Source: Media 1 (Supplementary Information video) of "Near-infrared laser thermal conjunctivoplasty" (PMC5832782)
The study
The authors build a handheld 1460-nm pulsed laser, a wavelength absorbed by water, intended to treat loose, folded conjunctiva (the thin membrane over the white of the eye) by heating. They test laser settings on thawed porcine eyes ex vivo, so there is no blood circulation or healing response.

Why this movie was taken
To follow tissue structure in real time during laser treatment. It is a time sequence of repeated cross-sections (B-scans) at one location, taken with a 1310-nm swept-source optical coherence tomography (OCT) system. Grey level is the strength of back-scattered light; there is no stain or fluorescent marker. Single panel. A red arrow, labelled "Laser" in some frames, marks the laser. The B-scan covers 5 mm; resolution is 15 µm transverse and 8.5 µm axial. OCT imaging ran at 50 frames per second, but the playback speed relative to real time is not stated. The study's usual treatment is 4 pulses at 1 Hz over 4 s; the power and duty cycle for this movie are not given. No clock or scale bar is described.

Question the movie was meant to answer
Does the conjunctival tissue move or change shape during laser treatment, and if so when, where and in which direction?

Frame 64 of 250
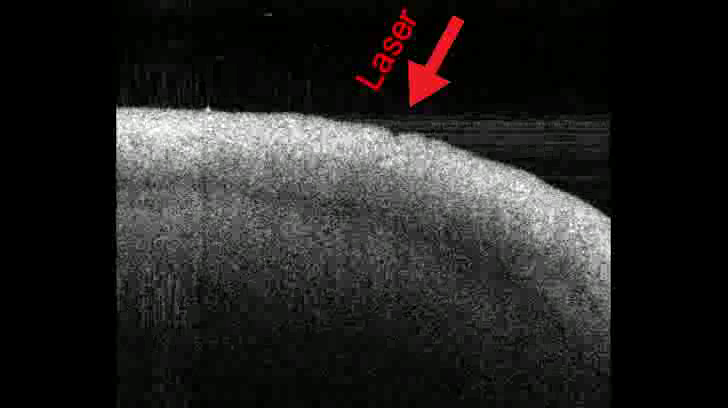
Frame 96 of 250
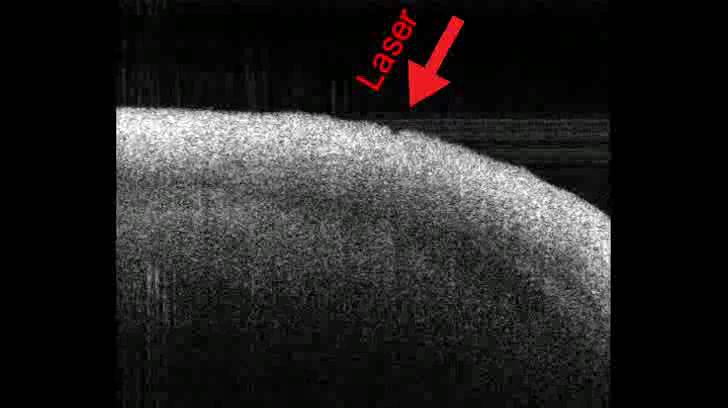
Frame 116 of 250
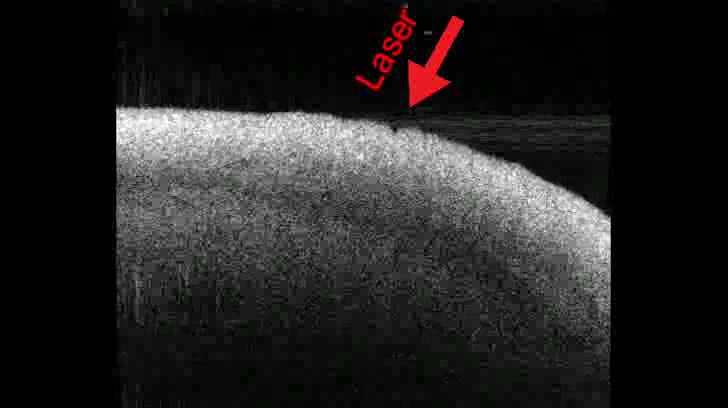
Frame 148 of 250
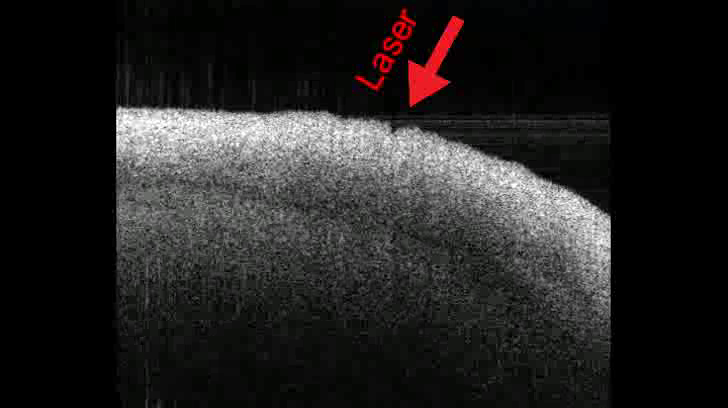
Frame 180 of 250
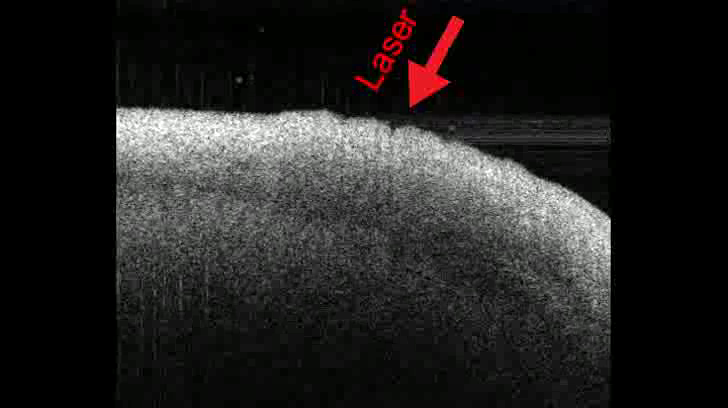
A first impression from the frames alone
Conjunctiva ratchets inward in four brief, two-sided contractions, each with a small symmetric recoil. Seen: inward steps begin near frames 59, 109, 159 and 210. Each lasts about ten frames, draws in both sides, and is followed by an outward return of up to about 10 µm while most of the step is kept. Established: heat denaturation shortens collagen irreversibly, whereas thermal and elastic strain can reverse. Inference: each pulse adds permanent stromal shortening plus a small recoverable part. The recoil could report cooling or the elastic load of the stretched surrounding membrane, and its time course could separate the two.

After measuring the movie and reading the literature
Heated eye membrane shrinks stepwise, then slightly relaxes
In one pig eye treated with a pulsed laser, the outer membrane was pulled in from both sides four times, about once a second, and in all four pauses it slid slowly back by roughly a tenth to a fifth while most of the shortening stayed.

What could not be tested comes first: this movie carries no laser trigger, temperature or force, and there is one eye and no control movie. The motion can be measured; its cause cannot.

Collagen heated past its shrinkage temperature shortens and stays short. Here the conjunctiva does so in four steps and gives a little back after each. Both flanks move toward the target in 4 of 4 contractions, starting near frames 57, 107, 158 and 209 and closing by about 99, 122, 90 and 67 µm. The 50-frame spacing matches the paper's four pulses at 1 Hz. Specks appear in the air shortly after each onset.

The recoil needed a stricter check, because chained tracking drifts by up to half a pixel on the right flank even before the laser. Independent keyframes settle it: 8 of 10 pairs after the laser starts move outward, and the two inward pairs overlap the end of a contraction. Seven of the eight hold on both flanks with three trackers, covering 4 of 4 pauses; three of three pre-laser pairs stay near zero. The measured parts of the four returns are 10, 18, 17 and 6 µm, about 9-19 % of each step. The first reader's description stands, though contraction has a longer tail than ten frames and the symmetry is approximate.

The cause is less clear. Simple thermal expansion has the wrong sign, since cooling tissue would draw in. In 3 of 3 pauses with consecutive outward pairs, the return speeds up between the first two, while the paper's temperature curves, from other runs, fall fastest first. This favours slow pull-back by stretched surroundings. But one pause slows again, and continuing shrinkage may mask an early cooling response. A reversible contraction of the heated network remains open, water return is weaker, and a small scan-scale change is not excluded because deep tissue could not be tracked. Separating cooling from load by time course is not possible with these data.

The source paper reports net two-sided shrinkage in one velocity map and shows final shrinkage in photographs; it does not describe steps or recoil. In porcine retina, some laser spots constrict during a single pulse and then expand, at submicrometre scale, ending in expansion. What remains new is the repeated, mostly retained step with partial return in conjunctiva, a new case of a known kind. Uncompressed scans with a laser trigger and thermal camera, repeated after cutting the surroundings free, would decide between load and cooling.

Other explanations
1. Reversible contraction of the heated network, relaxing on cooling. For: right sign; closing starts slowly, about 1.1-2.4 px in the first 4-6 frames of pulses 1-3, similar in size to the recoil. Against: opening does not start fastest, though masking is possible. About 28 %; may coexist.
2. Water returning to heated tissue. For: specks may be vapour or droplets; speckle keeps changing between pulses (keyframe correlation about 0.62-0.70 against 0.94-0.96 before). Against: no swelling measured. About 14 %.
3. Simple thermal expansion reversing. Wrong sign. Under 2 %.
4. Whole-eye motion. Flanks move oppositely in 4 of 4 pulses. About 1 %, though the target and right-flank surface do rise a few px.
5. Compression or tracking artefact. Chained tracking is affected; keyframe pairs with three trackers still give outward motion, with near-zero pre-laser control. About 2 %.
6. Scan-scale change from warm air. Would move deep tissue alike. Deep results are inconsistent: right-flank opening at 1.1 mm apparent depth was 0.6 px in one run but ranged from about 0 to 1.9 px in another at low correlation. Not excluded for the recoil; retained steps argue against it for the contraction. About 3 %.

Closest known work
Nearest: PMC4894600 (passages opened). OCT displacement maps of ex vivo porcine retina under one photocoagulation pulse; Class-2 sites (37.5 % of spots at 200 mW or less) constrict laterally during irradiation and expand afterwards. Same sign sequence and method family. Differs in tissue, single pulse, submicrometre motion, and ending in net expansion. Left as new: retained shortening with partial return repeated over four pulses, in conjunctiva, at about 10 µm.
PMC5832782 (source, opened): same movie; net two-sided shrinkage only.
PMC10053331 (passages opened): four 0.2-s, 3-W, 1460-nm pulses on mouse conjunctiva; endpoint shrinkage.
PMC11965573, PMC6788854: search openings only; laser heating readout by OCT.
Partial recovery of heat-shrunk collagen on cooling is recalled from older biomechanics work; searches found no open paper testing it, so it is a lead and may already cover this.

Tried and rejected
Deep tissue as static control: failed, correlation 0.2-0.3 during pulses and 0.5-0.7 in pauses beyond about 1 mm with scattered signs.
Chained tracking for recoil size: demoted, because it drifts before the laser.
Long keyframe pairs (121-157, p 0.38; 169-205, p 0.36): dropped in favour of 12-frame pairs. 169-205 agrees in flank sign but has outliers of up to 4 px near the target.
Exponential fits gave no usable time constant.
The "flat for 0.2 s" start seen in chained curves is mixed: pulses 3 and 4 were still closing by about 5-6 µm then, so it is replaced by the keyframe rate comparison.
Strain maps too noisy to locate the heated zone.
Compression: near-duplicate frames at 26, 51, 126 and keyframe jumps every 12 frames.

